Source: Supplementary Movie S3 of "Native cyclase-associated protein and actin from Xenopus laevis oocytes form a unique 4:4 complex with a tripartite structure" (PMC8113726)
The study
The authors purify the native complex of Xenopus cyclase-associated protein 1 (XCAP1) and actin from oocyte extracts, measure its mass, and image single complexes in solution by high-speed atomic force microscopy (HS-AFM).

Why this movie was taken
It tests how surface adsorption affects the complex's appearance. The mica is treated with APTES, which adds positive charges and makes proteins adsorb strongly; other movies use bare mica. There are no cells or fluorescent markers: a tip taps over the sample in buffer A, and colour shows height (z-scale 0–5 nm, brighter is higher). Single panel after a title card; scan area 100 × 100 nm, 80 × 80 pixels, 100 ms per frame (10 fps). The printed clock reads 10.7 s at the end.

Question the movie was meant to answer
What shape, height and motion does the complex show on a strongly adsorbing surface, and do these change over time?

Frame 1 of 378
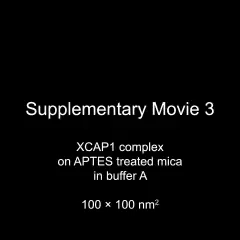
The system is a purified protein machine rather than a cell: cyclase-associated protein 1 from *Xenopus* oocytes (XCAP1), which is isolated together with actin. In other work, CAP recycles actin monomers. Its N-terminal half holds an oligomerizing coiled coil and a helical folded domain that, with cofilin, speeds subunit loss from filament pointed ends. Its C-terminal half, a WH2 region and a dimerizing CARP domain, binds ADP-actin and promotes exchange to ATP, so the monomer can polymerize again (PMC5951797, PMC10692737). Later work describes the native protein as a tetramer whose two side arms, each a CARP dimer, bind and release actin (PMC12363965). The complex should therefore appear as several lobes that shift on flexible linkers, and the arms should stand taller when they carry actin.

The experiment asks how much of that architecture and motion survives strong adsorption. Pinning on positively charged APTES might preserve an arrangement long enough to image it, but could also flatten, splay or immobilize domains, so stillness here would not prove rigidity in solution.

No molecule is visible yet. The title card names an "XCAP1 complex" on APTES-treated mica, whereas two companion movies name an "XCAP1-Actin complex". Whether this one still carries actin must be judged from its height.

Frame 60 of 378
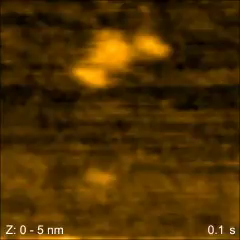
The XCAP1 complex, now lying on the APTES surface, appears as three compact lobes: a larger middle body about 15 nm across and a smaller lobe on either side, spanning about 40 nm end to end. That fits the tripartite form known for this protein. The middle body is probably the N-terminal helical folded domains gathered by their coiled coil, and the side lobes are probably C-terminal CARP dimers (PMC12363965). The low gap between the middle and one side lobe would then be a linker too thin or mobile to resolve.

Height suggests that these arms carry no actin. All three lobes stand about 2.5–2.7 nm above the surface. In the companion movies of actin-loaded complex on bare mica, lobes fall into two groups, near 3 nm and near 7 nm, and the tall ones are arms with actin. A 7 nm arm would saturate this 5 nm scale, and neither does. Flattening by APTES could lower an arm, but probably not by more than half while leaving the middle body so similar.

A fainter particle, about 1.2 nm high, lies apart, possibly a detached piece or another protein. The clock reads only 0.1 s, so this image gives an initial arrangement but not yet any motion, and tip width exaggerates the lobes' lateral size.

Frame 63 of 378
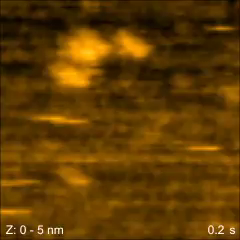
The complex keeps its three-lobed arrangement over this 0.1 s, as expected if APTES holds its domains firmly. All three lobes lie roughly 8–10 nm from their earlier positions, but the separate low particle has shifted about as far in the same direction. This is therefore most simply drift of the sample under the scan, not the complex travelling across the surface. It also means that the lobes moving together cannot show that they are linked.

With that shared shift removed, lobe spacing changes by only about 1–2 nm, close to the 1.25 nm pixel, and the outlines of the middle and side lobes differ slightly. Domains could be rocking on their linkers, but two noisy scans cannot establish it. Heights remain broadly similar, with no sign of collapse or lost material.

The new thin streaks each last only a scan line or two, about 1–3 ms. They may be loose protein briefly meeting the tip, or feedback noise, and are not new parts of the complex.

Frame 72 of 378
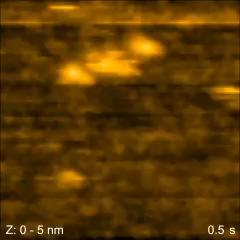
The complex straightens: its middle body swings relative to two nearly stationary side lobes, so strong adsorption has not frozen it. At 0.2 s the three lobes form a bend of roughly 120°. By 0.4 s they are in line, and they remain nearly so at 0.5 s. The side lobes stay about 29–30 nm apart while the middle body moves some 8 nm into the line between them. Between 0.2 and 0.5 s the separate low particle shifts only about 2 nm net, so drift cannot explain this; the motion that was unproven at 0.2 s is now clear.

The side lobes are the better-anchored parts, for a reason this movie does not show, since their low height gives no sign of actin holding them down. Flexible linkers probably let the putative N-terminal core move between them. The core also narrows to about 10 nm and stretches along the scan lines with ragged edges, so it may be reorienting, or being nudged by the tip, during imaging. All three lobes keep similar heights, arguing against dissociation.

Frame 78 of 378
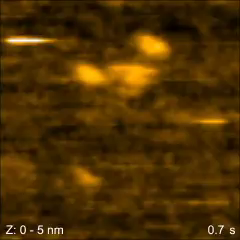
The complex bends again, so the straight form at 0.5 s was a passing arrangement rather than a settled one. By 0.6 s the middle body has shifted about 3 nm to one side of the line joining the side lobes. By 0.7 s it has crossed to about 8 nm on the other side, a move of some 12 nm in one scan, restoring an angle near 120°. The side lobes stay about 29 nm apart and mostly share the low particle's drift.

The putative N-terminal core is probably wandering on flexible linkers between better-anchored ends. Staying within about 19 nm of both side lobes while moving independently fits tethering, without proving it. Its reversal of direction argues against a steady push from the tip, though not against tip-assisted hops. The core also changes from a compact block to a wedge with a lower tail, from reorientation or movement during the scan. All three lobes persist, so nothing suggests dissociation.

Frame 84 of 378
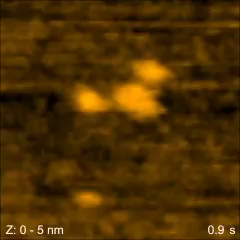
The complex pauses in its bent form: after the large swing that ended at 0.7 s, the middle body stays on the same side of the two side lobes through 0.9 s, at an angle of about 115–120°. All three lobes shift by roughly 10 nm together, but so does the separate low particle, so this is drift. Without it, the middle body moves only about 2–3 nm relative to its neighbours, and the side lobes remain about 29 nm apart.

The putative N-terminal core therefore seems to alternate between hops and brief rests, probably as APTES catches and releases it while its linkers limit its reach; three scans are too few to estimate a dwell time. The core also fills out from a wedge into an oblique body about 20 × 14 nm. Its helical domains may have spread or turned on the surface, though some of the earlier wedge may reflect movement during the scan. No lobe is lost.

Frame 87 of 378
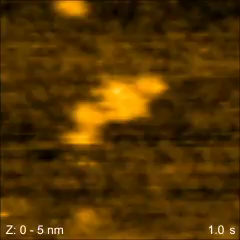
The complex leaves its bent form and straightens again, so the rest at 0.7–0.9 s was temporary. After removing about 6–7 nm of drift shared by the side lobes and the low particle, the middle body has moved roughly 9 nm, back into the line between the side lobes. These remain about 29 nm apart, supporting a mobile, putative N-terminal core tethered between anchored ends. The core now almost joins both neighbours, and a small spot on it stands higher, perhaps from a domain turning upward. Its ragged edge suggests it moved during the scan.

A fourth lobe now touches one side lobe, about 10 nm from its centre, but ends abruptly at one scan line. It was probably mobile, leaving or arriving within milliseconds. At about 2.8 nm it is no taller than the complex's own lobes. It could be a loose protein visiting the complex or a domain swinging out; the neighbouring lobe's unchanged size makes a split less likely. The additional particle at the field's edge probably drifted into view.

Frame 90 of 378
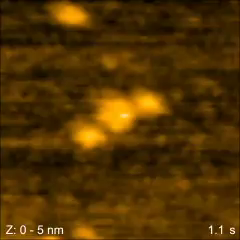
The complex gathers its middle body back into a compact form while staying nearly straight, so the ragged, almost fused outline at 1.0 s was transient. The putative N-terminal core is now a rounded body about 15 nm across. It lies only about 3 nm off the line between the side lobes, which gives a gentle bend near 155°, and low gaps again separate it from both neighbours. Its helical domains have probably settled closer together, or simply moved less during this scan. The side lobes remain about 29 nm apart, still acting as anchors, and their shared shift broadly matches that of the separate particles.

The fourth lobe has gone from beside its neighbour, which has not clearly enlarged. This favours a loose protein that briefly visited, though a domain folding back remains possible. The high spot now sits elsewhere on the core and spans only a scan line or two, which weakens my suggestion of a domain turning upward; a momentary tip contact would look similar.

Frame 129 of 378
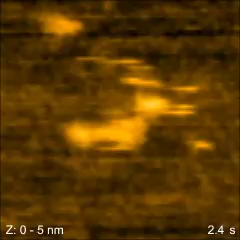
The complex keeps changing shape between two anchored ends, yet its core favours one side and crosses only at the end. In every scan from 1.1 to 2.3 s the putative N-terminal core lies about 2–6 nm to the same side of the line between the side lobes, the side it held at 0.1–0.3 s. Within that range it spreads sideways at 1.3 s, merges with one side lobe at 1.5 s, eases to within about 3 nm of the line at 1.7 s, and crowds against the other side lobe at 2.2 s. At 2.4 s it lies about 5 nm on the opposite side, a crossing of some 10 nm in one scan. The fused outline I called transient at 1.0 s is a recurring state.

The side lobes stay about 27–30 nm apart; at 2.4 s the merged core and nearby streaks blur both ends. The core remains within about 22 nm of each, which continues to support tethering. Its ragged, spread form probably reflects helical domains shifting on the surface, partly during the scan.

New streaks near one side lobe suggest a loose, mobile protein, but its identity and any binding are unclear. All three lobes persist.

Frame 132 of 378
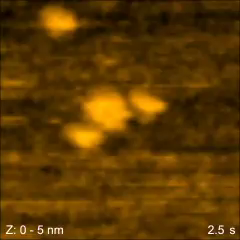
The complex swings back from the position it reached at 2.4 s: the putative N-terminal core crosses the line between the side lobes, from about 5 nm on one side to 5 nm on the other, a move of some 10 nm within one scan. The excursion therefore lasted about one scan, and the core is back on the side it favoured before. The separate particle shifts only about 2 nm, so this is internal motion. The core has also pulled away from the side lobe it had merged with, and has gathered into a compact body about 18 nm across, giving a bend near 140°. Its helical domains have probably come together again, so the spread form was reversible rather than surface-driven unfolding.

The side lobes are about 29 nm apart, with no sign that the crossing stretched the complex lastingly. One lobe is now wedge-shaped and has lost its highest point, perhaps by tilting. The streaks and small spot nearby have gone without any lobe clearly enlarging, which gives no support for stable binding of a loose protein.

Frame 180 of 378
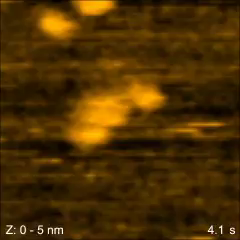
The complex keeps cycling through bent and straight forms, with no sign of settling after 4 s on APTES. The putative N-terminal core moves from about 5 nm on one side of the line between the side lobes (2.5 s) to in line (3.0 s), then about 4 nm across it (3.3 s). It returns some 9 nm by 3.5 s, and lies on that first side again at 3.8 and 4.1 s. It also trades contacts, touching one side lobe at 3.0–3.3 s and spreading onto the other by 4.1 s, probably as its helical domains catch on different surface sites. The side lobes stay about 28–31 nm apart and drift is only 1–2 nm, which strengthens the tethered-core reading.

A neighbour appears beside the separate particle at 3.5 s, is absent at 3.8 s and lies about 17 nm from it at 4.1 s. With so little drift, it must itself be mobile: a loose protein or, speculatively, the core of a second complex mostly outside the field.

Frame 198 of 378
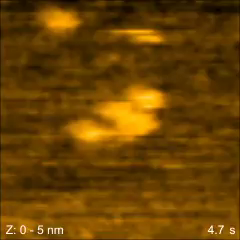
The complex keeps up its crossings, but now holds one side for a while and then leaves it quickly. The putative N-terminal core lies about 4–5 nm off the line between the side lobes at 4.1–4.2 s. It appears in line at 4.3 s, is back by 4.4 s and reaches about 7 nm at 4.5 s. It then crosses some 9–10 nm by 4.6 s, and stays about 3 nm across at 4.7 s. The side lobes remain about 28–29 nm apart, so the anchors have held through this.

At 4.7 s the core spans both sides of that line, an oblique body some 25 nm long. Its helical domains may have spread apart with some caught on each side, or the core may have moved during the scan. A tall spot flashing beside it at 4.3 s could likewise be the core caught mid-hop, or a loose protein.

The mobile neighbour has left its place at the field's edge by 4.2 s; only brief streaks follow, as expected of loosely held protein.

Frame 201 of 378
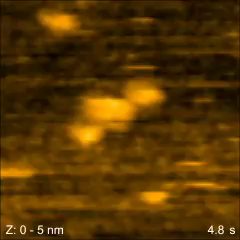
The complex draws its spread core back together on one side, so the oblique form at 4.7 s lasted no more than a scan or so. By 4.8 s the putative N-terminal core has moved about 8–9 nm. It crosses from roughly 3 nm on one side of the line between the side lobes to 3 nm on the other, and shifts toward the middle of that line. The separate particle stays within about 1 nm and the side lobes remain about 29 nm apart, so this is internal motion.

The compact core, about 20 nm long, now sits where one end of the oblique body lay, with a lower ledge trailing back. Its helical domains may have released one surface site and gathered at the other, though a core moving during either scan could look similar.

A small particle appears about 40 nm away, starting abruptly and lasting only a few scan lines. With all three lobes intact, it is probably a loose protein landing briefly rather than a lost domain.

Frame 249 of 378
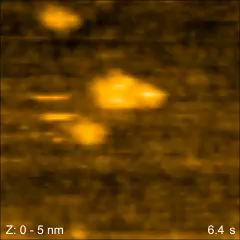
The complex receives a visitor and then stays on one side. At 4.9 s a fourth lobe, about 3 nm high and 12 nm from one side lobe, lies against it among fresh streaks; by 5.0 s it has gone and all three original lobes remain. It was probably a loose protein that touched down and left. A smaller, equally tall spot beside the same lobe at 5.8 s is gone by 5.9 s, probably another brief visitor.

The putative N-terminal core meanwhile moves from the line at 5.0 s to its usual side and does not recross in any scan up to 6.4 s. It does not settle steadily: it swings to about 7 nm off the line at 5.2 s, returns to 4 nm at 5.3–5.5 s, reaches about 9 nm at 6.0 s with an angle near 115°, eases to 5 nm, and is 7 nm off at 6.4 s. It also trades partners, leaving the first side lobe and merging with the other. Surface contacts have probably caught it on that side. The side lobes remain about 28–31 nm apart.

The lobe it joins varies between about 2.0 and 2.7 nm in height from scan to scan, except beside the 5.8 s visitor, without holding a taller or lower posture. These are small changes, far below the rise expected if actin bound.

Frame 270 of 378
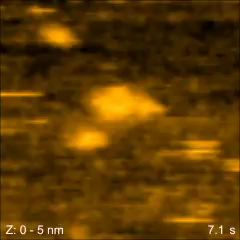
The complex stays held in its strongly bent form, the longest such spell so far. In every scan from 6.4 to 7.1 s, the putative N-terminal core lies about 6–9 nm to its usual side of the line between the side lobes and touches or nearly touches the same lobe. APTES, contact with the neighbouring lobe, or both have probably caught the core; this need not be permanent. Its outline still changes: a neck separating it from that lobe sharpens at 6.8–7.0 s and fills in by 7.1 s. The domains may therefore be shifting in place.

The side lobes stay about 27–30 nm apart. The 7.1 s shift is greatest at the separate particle and fades down the scan, so it is probably drift during imaging.

High points come and go on the core and joined lobe, often when the surface also reads higher; measured above the surface, the core stays near 2.5–2.8 nm, so the bend brings no lasting change in height. Fresh streaks away from the complex suggest mobile protein or feedback noise, without visible binding.

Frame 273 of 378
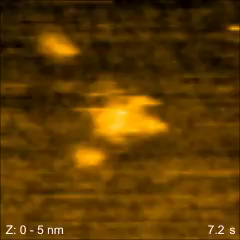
The complex stays in its bent form but becomes restless again. The putative N-terminal core remains about 8–9 nm to the same side of the line between the side lobes and is still fused with the same lobe, so its hold has lasted into 7.2 s. The three main lobes move about 7 nm together. The separate particle moves about 5 nm the same way, so most of this is drift.

What changes is the core's edge: a wedge-shaped projection appears beside the joined lobe but ends after only a few scan lines. A helical domain may have swung out for a few milliseconds and returned, much as at 1.0 s, although a loose protein could look alike. Because the wedge lies near the joined lobe's 7.1 s position, that lobe might also have been caught twice as the sample shifted. Low material near the core is partly a thin patch, only about half a nanometre high, that has sat at the same place beside the complex since about 1 s, so it is surface texture or thin adsorbed protein rather than something released now. A taller ridge crosses the core, perhaps where domains overlap. The side lobes stay about 28–30 nm apart, with no sign of dissociation.

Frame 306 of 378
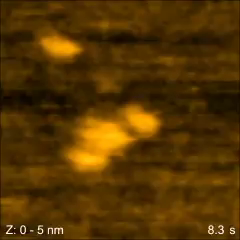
The complex loosens its strongly bent form and passes its contacts from one side lobe to the other. At 7.2 s the putative N-terminal core lies about 8 nm off the line between the side lobes; it eases to about 5 nm by 7.4 s and is roughly 3 nm off at 8.3 s, after a swing back to about 7 nm at 8.1–8.2 s. No scan shows a recrossing. The core spreads toward the other lobe at 7.5 s, bridges both at 7.7 s, leans back on its first partner at 7.9–8.1 s, then leaves it. Neither contact is therefore lasting, and whatever holds the core to one side, probably its contacts with APTES, biases it without locking it. The anchors stay about 27–29 nm apart.

The core rises to about 3.2–3.4 nm above the surface at 7.3 and 7.7 s and is back near 2.5–2.8 nm afterwards. Domains may overlap for a scan at a time, though the streaks of this period mean tip noise could add to it.

The thin patch beside the complex stays put while the core moves away, as expected of surface texture or adsorbed protein.

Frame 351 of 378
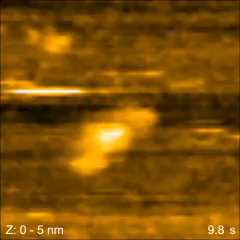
The complex settles into a gentler bend, broken by one tall outward swing. The putative N-terminal core lies about 2–5 nm off the line between the side lobes in almost every scan, always on the same side, so it mainly rearranges in place. The exception is 8.9 s, when a tall lobe, about 3.7 nm high, juts beyond the core's usual edge and shifts its centre to about 6 nm off. At 9.0 s a 3.5 nm peak sits on the core nearer one side lobe, and by 9.1 s it is back to 2.7 nm. The surface itself is little raised in those scans. Domains may have stacked briefly, or a loose protein may have landed on the core; even this peak falls well short of the 7 nm of an actin-loaded arm in the companion movies.

The core fuses broadly with one lobe at 9.0 s, gathers by 9.3 s and joins both again at 9.8 s. A thin arc between core and lobe at 9.5 s might be a stretched domain or linker, but one scan cannot decide. A bright spot beside that lobe at 9.6 s lasts one scan, like earlier visitors. The apparent rise at 9.8 s mostly disappears once the raised surface is subtracted.

The side lobes remain about 26–28 nm apart, but the line joining them has turned from about 30–35° before 8 s to about 41°, so one anchor has crept a few nanometres.

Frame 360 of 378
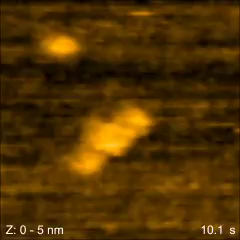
The complex relaxes from its gentle bend to almost straight. The putative N-terminal core lies about 2–3 nm off the line between the side lobes from 9.8 to 10.0 s. At 10.0 s a low ledge extends beyond that line, and by 10.1 s the core is centred within about 1 nm of it, with its tallest ridge slightly across and a low shoulder left behind. Its helical domains probably shift piecemeal between surface contacts, though movement during a scan could mimic this. No clear crossing has occurred. The side lobes stay about 27–28 nm apart.

The core's bright 9.8 s peak vanishes with the raised baseline and streaks, supporting a feedback contribution. One side lobe reads about 0.4 nm taller at 10.0 s and subsides by 10.1 s. That is its highest value in the movie but lasts one scan, so a brief tilt is possible and actin binding is not indicated.

The small neighbour of the separate particle fades to a shoulder at 9.9–10.0 s, leaving one compact body by 10.1 s; it may have merged or departed.

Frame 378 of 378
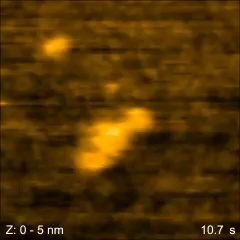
The complex ends as a three-lobed, near-straight body, its middle still rearranging between anchored ends. From 10.1 to 10.3 s the putative N-terminal core stays within about 2 nm of the line between the side lobes. By 10.4 s it has moved about 5 nm toward one side lobe, opening a gap to the other. By 10.5 s it has shifted back and fused with that other lobe, then touches both at 10.6–10.7 s. It sits about 2–3 nm off the line on its usual side, so it has not crossed since 5.0 s.

The core's tallest peak of this interval, about 3.4 nm, comes at 10.4 s, where it crowds its neighbour; overlapping domains may contribute, and smears in the same scan suggest some tip noise. The smears at 10.2 and 10.4 s vanish within a scan, consistent with loose protein. The thin patch beside the complex is still in place.

The anchors are not perfectly fixed. They finish about 26–27 nm apart, slightly closer than the 28–29 nm of the first seconds, and the line joining them has turned by some 15° since 1–2 s.

Over 10.7 s, APTES restrains the complex without freezing it. All lobes persist near 2.4 nm (sides) and 2.7 nm (core), with no sustained flattening and no actin-like rise. Domain identities remain inferred.

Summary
XCAP1 behaves as a tethered machine: a mobile middle body between two better-anchored side lobes. From other work, the middle is probably the N-terminal helical folded domains gathered by their coiled coil, and the side lobes probably CARP dimers, which bind actin reversibly (PMC12363965). This movie cannot confirm those identities, but the lobes are too low to suggest actin on the arms, so the complex probably had little or none bound.

From 0.1 s the complex shows three lobes. The middle swings into line by 0.4–0.5 s, crosses to a bend by 0.7 s, rests there until 0.9 s and straightens at 1.0 s. It then keeps mostly to one side of the line between the side lobes, with short crossings at 2.4, 3.2–3.3 and 4.6–4.7 s, each about 7–12 nm. After touching the line at 5.0 s it never crosses again: it is strongly bent near 6.4–7.3 s, then gently bent, and nearly straight from 10.0 to 10.7 s. Throughout, the middle spreads, gathers and changes which side lobe it touches. Brief visitors touch the complex at 1.0, 4.9 and 5.8 s. All three lobes persist.

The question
The movie answers this for one complex. Shape: three lobes, about 40 nm end to end, bent (0.9 s, frame 84; 7.1 s, frame 270) or nearly straight (10.7 s, frame 378). Height: the side lobes stand about 2.4 nm and the middle 2.7 nm above the surface, with no lasting change and only brief middle peaks up to 3.7 nm (8.9 s, frame 324). In the companion movies, the bare-mica XCAP1 complex stands about 3.1 nm, so APTES may flatten it slightly, whereas actin-loaded arms reach about 7 nm. Motion: the side lobes hold about 26–31 nm apart and creep slowly, their line turning some 15°, while the middle moves farther between scans (median 2.7 nm against 1.6 nm). In the actin-loaded bare-mica movie the whole complex turns from side to side within a second, so adsorption probably restrains the ends here. Over time, crossings in the first 5 s give way to one-sided bending and then a straighter form, but one complex cannot show a general trend.

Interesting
1. The side lobes hold their places while the middle wanders, although they show no sign of actin. The CARP dimers themselves may stick to APTES more firmly than the N-terminal core. The difference in mobility is clear; the cause is a guess, and tip-assisted hops remain possible. Test: vary salt and tapping force, and image CARP dimers and N-terminal fragments separately.

2. The middle body alternately touches each side lobe (for example 7.4–8.3 s and 10.4–10.7 s). In an actin-loaded complex, the same reach might let the N-terminal domains contact actin held at either end. Contact is moderately certain, given tip broadening; function is speculative. Test: repeat with added ADP-G-actin and watch whether arms rise and contacts change; shorten the linkers and measure actin recycling.

3. The middle keeps to one side in about 92 of 107 scans and crosses only for one to three scans at a time. An uneven surface contact or an asymmetric attachment of the arms could cause this. Confidence in the bias is high for this molecule, low for the cause. Test: image many complexes and see whether the preferred side is random.

